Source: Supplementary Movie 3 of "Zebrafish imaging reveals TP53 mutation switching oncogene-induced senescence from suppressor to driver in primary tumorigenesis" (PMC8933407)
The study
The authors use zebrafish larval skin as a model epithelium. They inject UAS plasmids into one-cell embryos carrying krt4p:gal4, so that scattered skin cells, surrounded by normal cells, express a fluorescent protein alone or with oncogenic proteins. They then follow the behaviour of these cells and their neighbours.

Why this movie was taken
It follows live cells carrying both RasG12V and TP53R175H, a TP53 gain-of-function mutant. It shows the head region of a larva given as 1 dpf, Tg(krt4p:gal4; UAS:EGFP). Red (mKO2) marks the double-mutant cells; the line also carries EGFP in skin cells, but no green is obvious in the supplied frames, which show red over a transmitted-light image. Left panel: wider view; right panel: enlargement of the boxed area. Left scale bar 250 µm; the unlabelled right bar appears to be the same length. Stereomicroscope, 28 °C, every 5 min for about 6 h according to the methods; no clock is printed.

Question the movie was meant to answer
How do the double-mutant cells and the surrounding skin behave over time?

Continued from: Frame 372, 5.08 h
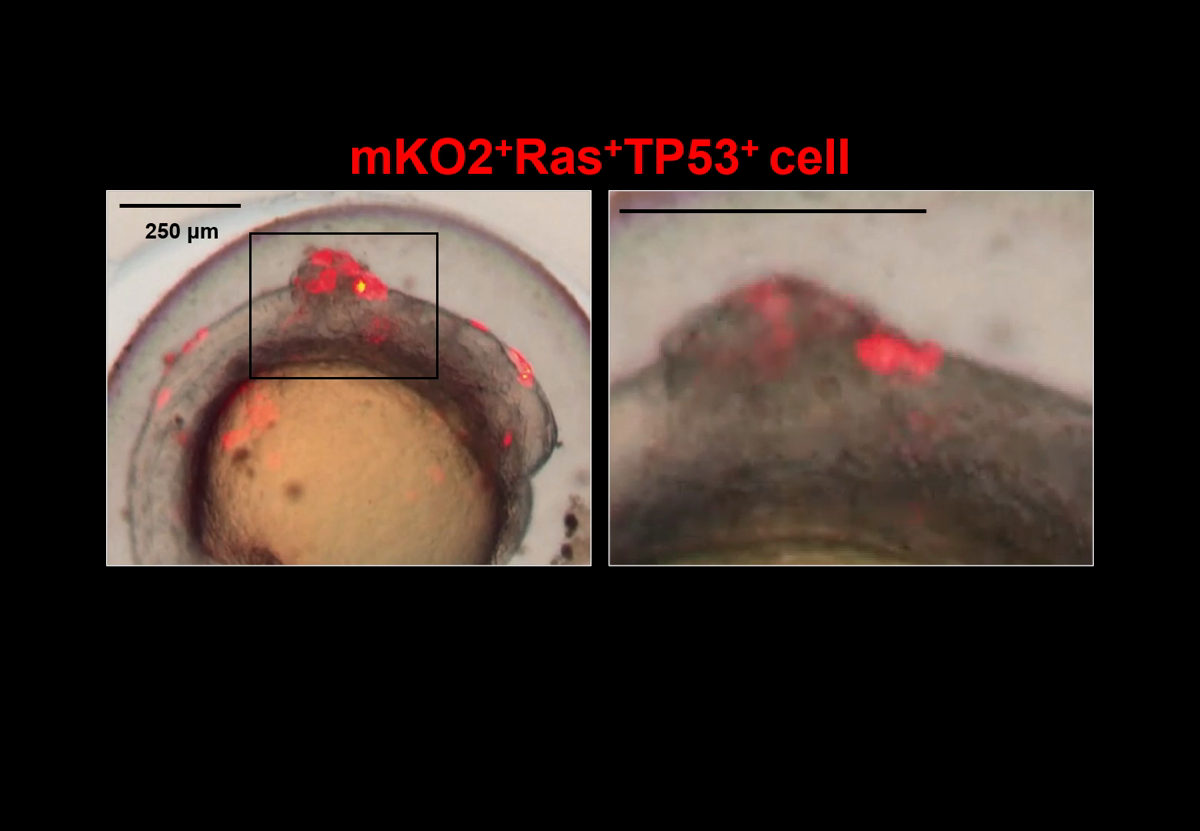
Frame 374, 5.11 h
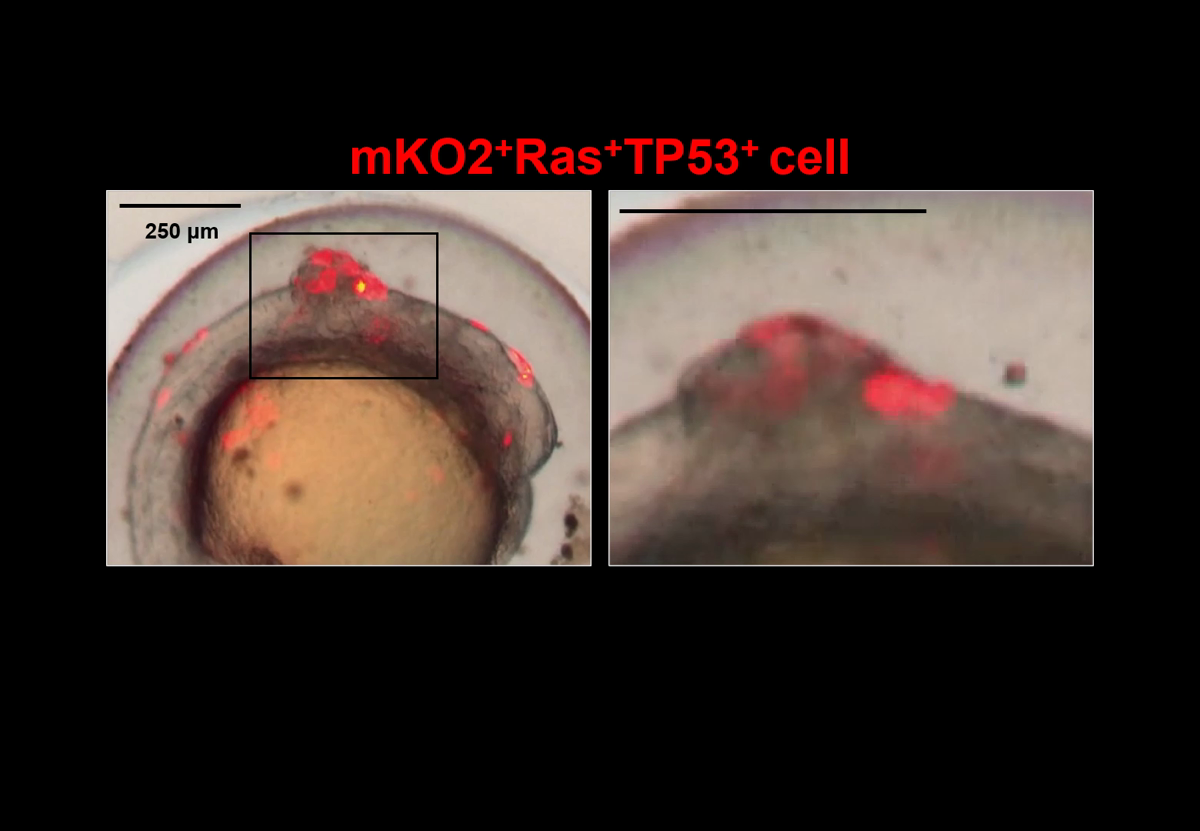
The double-mutant cells stay in the skin, and this step, the replay of the 2.11 h repositioning, shows no new response. The crest and main group shift together by roughly 30-35 µm, so this is sample movement. The main group is still two touching lobes about 70 µm long.

Better focus brings back the shed body: compact, dark, about 15-20 µm across and clear of an unbroken skin outline. This fits a whole extruded cell and an intact barrier. Its reddish tint is faint at most, so its mutant identity rests mainly on the tint before release.

mKO2 returns together at the crest and below the main group, so those cells were not lost at 5.08 h. At the crest it follows the outer surface toward the main group and surrounds a grey, oval profile, perhaps an unmarked cell enclosed by mutant ones. The mound's far side is now steep, near 60°, compared with about 50° early in this replay, so the change toward a dome has been gradual.

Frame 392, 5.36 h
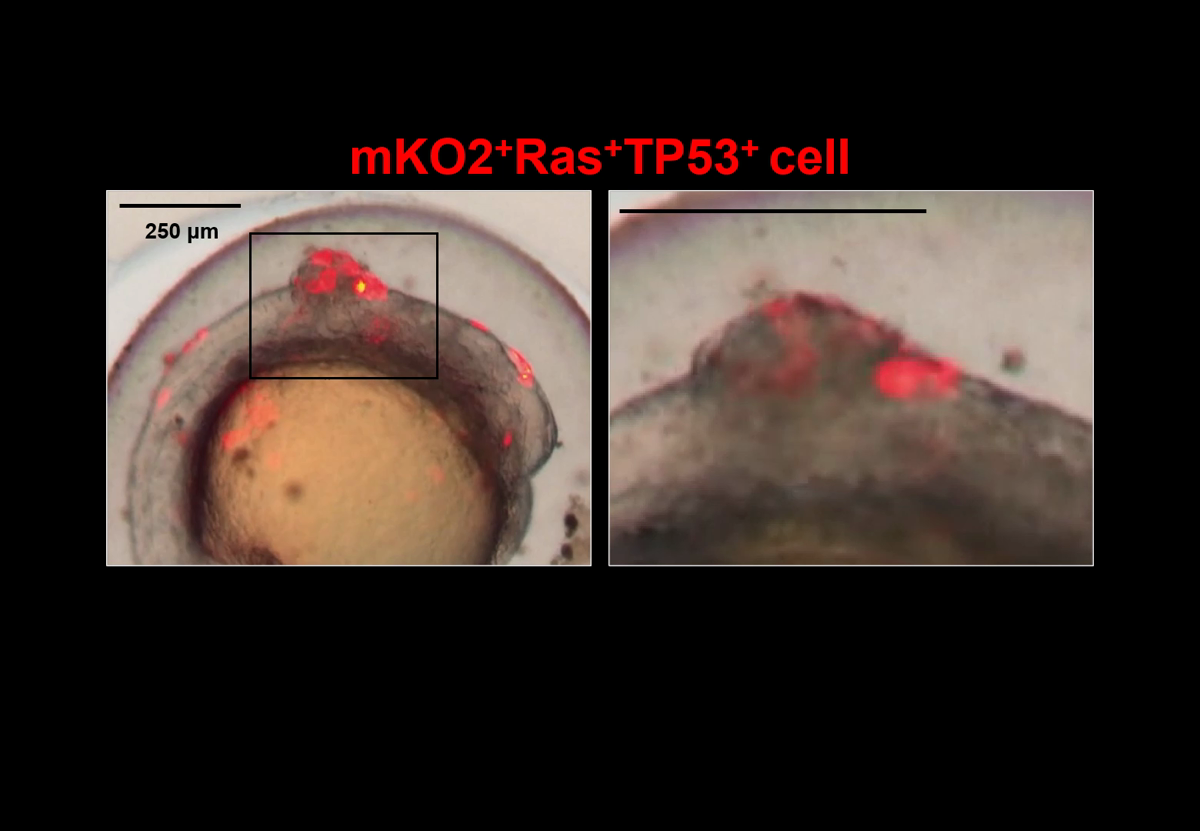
The double-mutant cells stay attached, but the skin at the crest may be loosening small bodies. Grey, fuzzy material shows faintly just above the mound's outer edge by about 5.25-5.3 h and clearly by 5.36 h, matching what was noted at about 2.30 h. It carries no clear mKO2, so it could be extruded or dying cells, fragments, or debris coming into focus with the sharper surface; no body is seen leaving.

The main group keeps its two touching lobes. Its speck flashes at 5.16 and 5.23 h, when mKO2 also surges at the crest, below the group and near the yolk, and is gone at 5.19 and 5.25 h. That alternation strengthens the case for a gain change and saturation over new expression.

The grey, oval profile at the crest persists within its mKO2 border, so it is a stable feature, perhaps an unmarked or weakly expressing cell. Crest and main group rise almost equally, mostly by embryo movement. The shed body stays clear of an apparently continuous outline.

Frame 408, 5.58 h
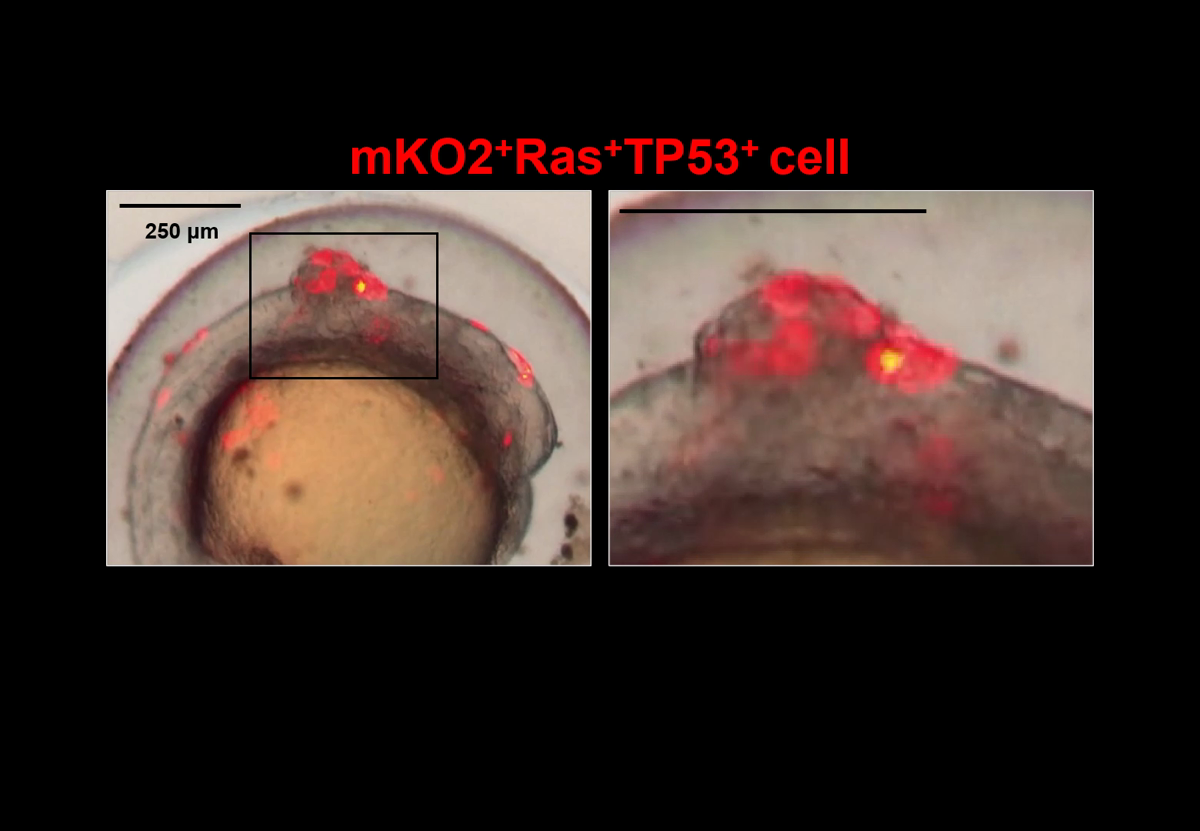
The double-mutant cells stay in place while more of the crest is revealed as mutant. At 5.38 h mKO2 jumps together at the crest, in the main group, below it and near the yolk, stays high, collapses for one step at 5.55 h and returns by 5.58 h. This replays the gain or threshold changes of 2.38-2.55 h rather than new growth, spread or loss. The main group's speck enlarges between these dips, so a small rise from reporter accumulation, rounding or sharper focus may be added to its saturation.

At the crest, stacked rounded lobes fill with mKO2, while a patch on the mound's outer side stays grey even at this sensitivity. The bulge therefore probably mixes mutant cells with unmarked or very weakly expressing ones.

The shed body now looks reddish while the grey material above the crest stays mostly uncoloured, modestly strengthening its mutant origin. Crest and main group rise almost together, so the mound gains no height of its own here. No new body leaves, and the skin outline looks continuous.

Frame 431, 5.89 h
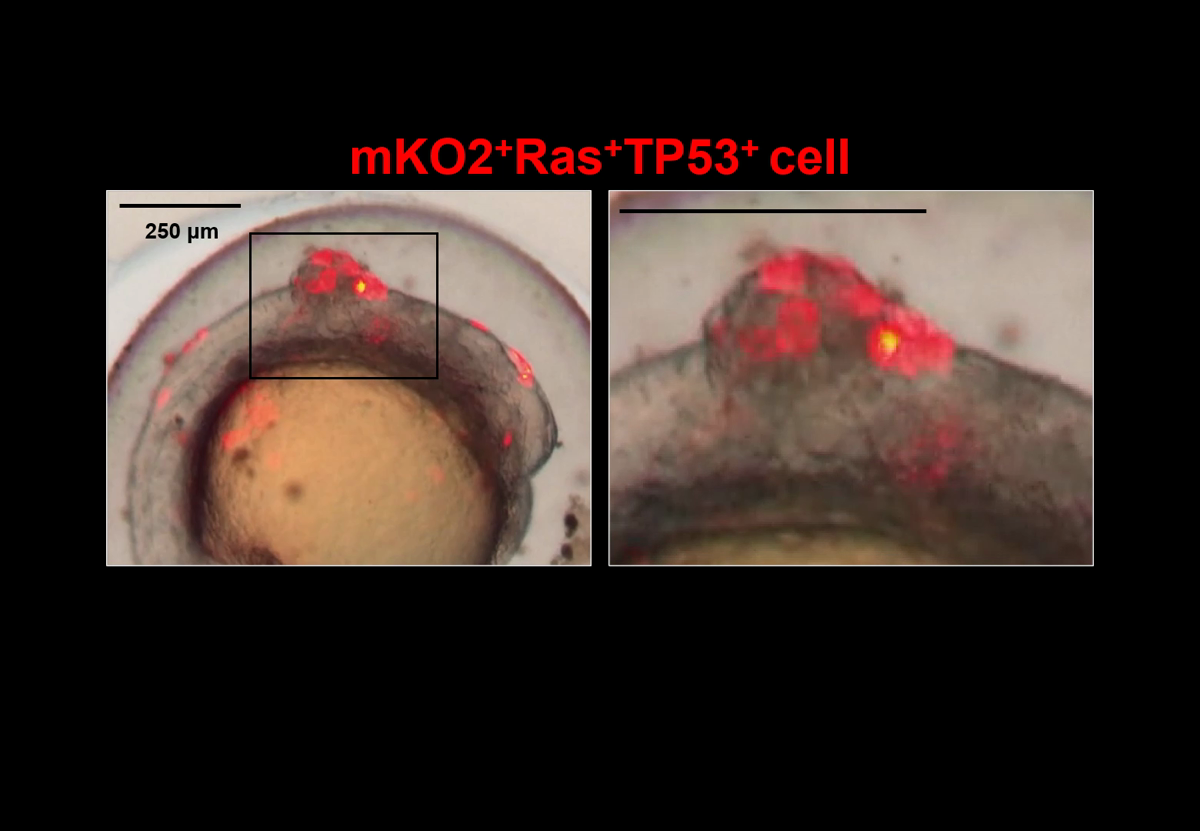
The double-mutant mound at the crest keeps the narrow, steep-sided shape it has been approaching through this replay, and its cells stay in the skin. Its outer side draws in by only about 5 µm relative to the main group and looks rounder; its width at half height, near 165 µm, compares with about 200 µm at the start of this closer view. Neighbours squeezing the base, or crowded mutant cells rounding up, could cause this slow narrowing, though embryo rotation and growth of the head remain possible. Crest, main group and nearby skin all move outward by about 10-25 µm, so the mound itself gains no clear height.

Within the mound, separate mKO2-positive lobes surround a persistent grey patch, supporting the mix of mutant and unmarked or weak cells. A small, dark, uncoloured body becomes clearer in the notch beside the main group, perhaps a loosening cell, but it does not detach.

The main group stays lobed. Its speck and the weak mKO2 below it fade together at 5.89 h, along with an overall tone change, so imaging explains this better than cell loss. The mKO2 patch below turns speckled, perhaps fragmenting cells, but sharper focus is likelier.

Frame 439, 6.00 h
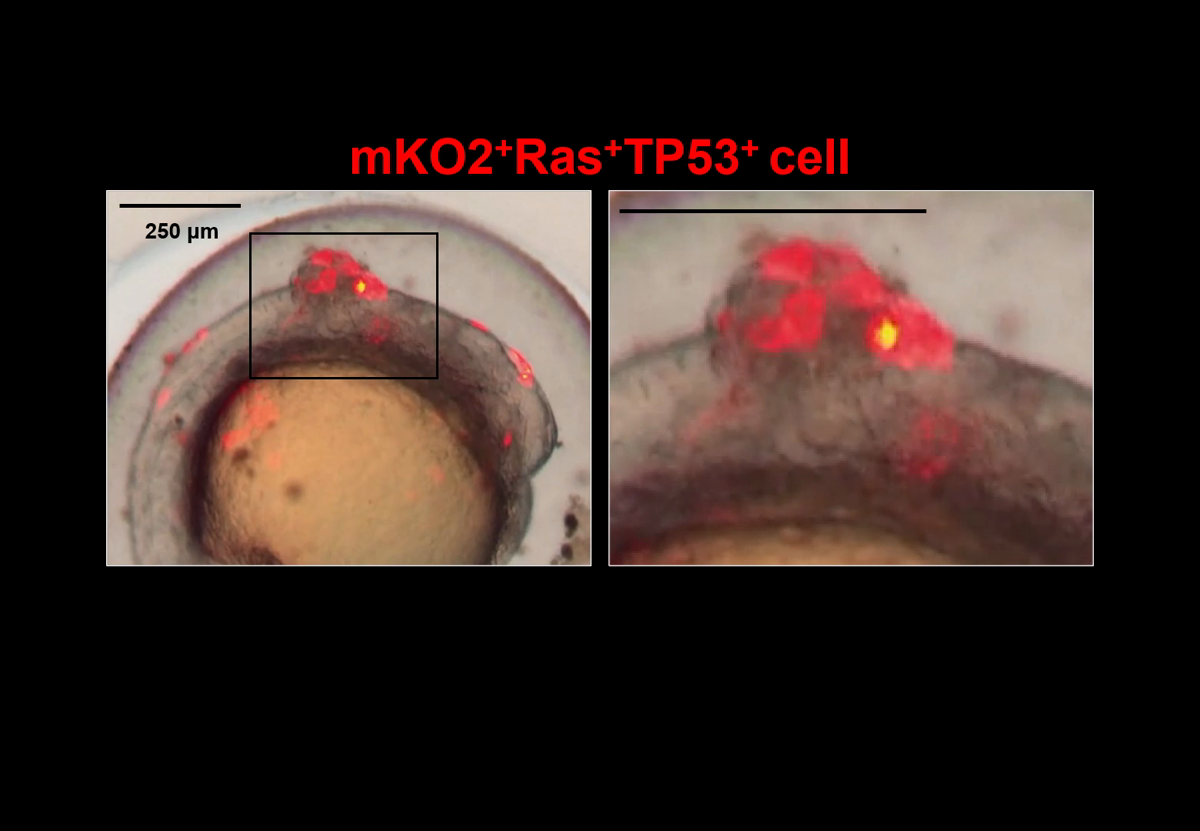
The double-mutant mound at the crest holds its dome shape, with its cells still joined to the skin. Its outer side moves in by at most about another 5 µm, while its top, the main group and the skin on both sides all rise together by about 5-7 µm. The rise is therefore embryo movement or growth, and the mound gains no height of its own in this last step; only a slight further narrowing could reflect crowded cells rounding up or neighbours squeezing the base, and slight rotation would also explain it.

Inside the mound, two mKO2-positive lobes that were distinct now look more continuous, perhaps pressed together, though softer boundaries and stronger signal could produce the same look. The grey patch beside them persists.

The main group's speck rebounds by 5.93 h as the overall tone recovers, confirming that its fade was imaging, not cell loss. The mKO2 patch below also persists without dispersing, so fragmentation there is less likely. The small dark body in the notch remains attached, no new release is visible, and the surrounding skin outline looks continuous.

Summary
Skin epithelium normally stays sealed while neighbours squeeze out unfit cells. Here Gal4 drives mKO2-marked RasG12V/TP53R175H cells scattered among normal ones, beginning with the crest already a broad, uneven mound (0.00 h). Most marked cells stay in the skin. mKO2 in the strongest frames climbs throughout, probably through reporter accumulation, but on top of it all signals flicker together (for example 2.04-2.08, 2.18-2.58 h), which is gain or threshold change. One small, faintly mKO2-tinted body beside the main group rises onto the surface and is free by 1.75 h, leaving no visible gap. On the opposite flank, a clearly marked cell goes from flush (to about 1.64 h) to a wedge (1.73-2.05 h) to a ball perched on the outline (2.42-3.00 h), still attached. The main group persists as lobes. The crest narrows gradually from the start, from roughly 200 to 160 µm at half height, into a steeper dome of mKO2-positive lobes mixed with grey areas, while its profile area hardly changes. After 3.00 h the wide view freezes and the enlargement replays the same episode, with the release at 4.75 h. Labelled hours are therefore playback time. The close view contains about 100 distinct images; at the stated 5 min this would be about 8 h rather than 6, so true rates remain uncertain.

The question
The movie answers this partly. Double-mutant cells mostly persist and form a raised, multi-lobed mound rather than being promptly cleared. Removal does occur: one release, of a probably mutant body (1.62-1.75 h, replayed 4.55-4.75 h), and one unmistakably marked cell that protrudes without leaving. The surrounding outline stays apparently continuous. The mound is reshaped more than it visibly grows. Unmarked or weakly expressing cells seem to be included in it (5.58-6.00 h), so neighbours may be disturbed too, but without visible EGFP or a membrane label their behaviour cannot be followed. No division is resolved. The study's RasG12V-only movies also show a marked cell rounding and protruding, and a dull marked body leaving beside marked cells that stay, so those two events are not specific to the double mutant. In other fish-skin work KRasV12 alone can form cell masses (PMC8664939), so the contribution of TP53R175H to the mound remains untested here.

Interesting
First, grey areas persist inside the mutant mound. They may be normal neighbours recruited, damaged or induced to proliferate by mutant signals, or weakly expressing mutants. Their presence is fairly secure, their identity is not. Confocal imaging with a membrane label, EdU and phospho-histone H3 would show who they are and whether they divide.

Second, single marked cells leave or protrude while adjoining groups stay. Isolated cells may be easier to extrude than clusters, or these cells may have been dying; against a general size rule, vSrc cells in the early fish surface layer extrude at similar rates whatever the cluster size, by a ring within the transformed cell itself (PMC6224566). Confidence is low from two events. Varying clone size while imaging actomyosin, junctions and a caspase reporter would separate these.

Third, the mound becomes a steep-sided dome while its cells stay joined and its profile area stays nearly constant. It could be stalled collective extrusion or crowded cells rounding up. Narrowing is fairly secure, though embryo rotation and head growth contribute. Longer 3D imaging of a mounted, dechorionated embryo, with local laser cuts at the base and myosin inhibition, would test whether neighbours squeeze it, and would show whether mKO2 patches below the surface are cells that have moved inward or just skin facing the camera.

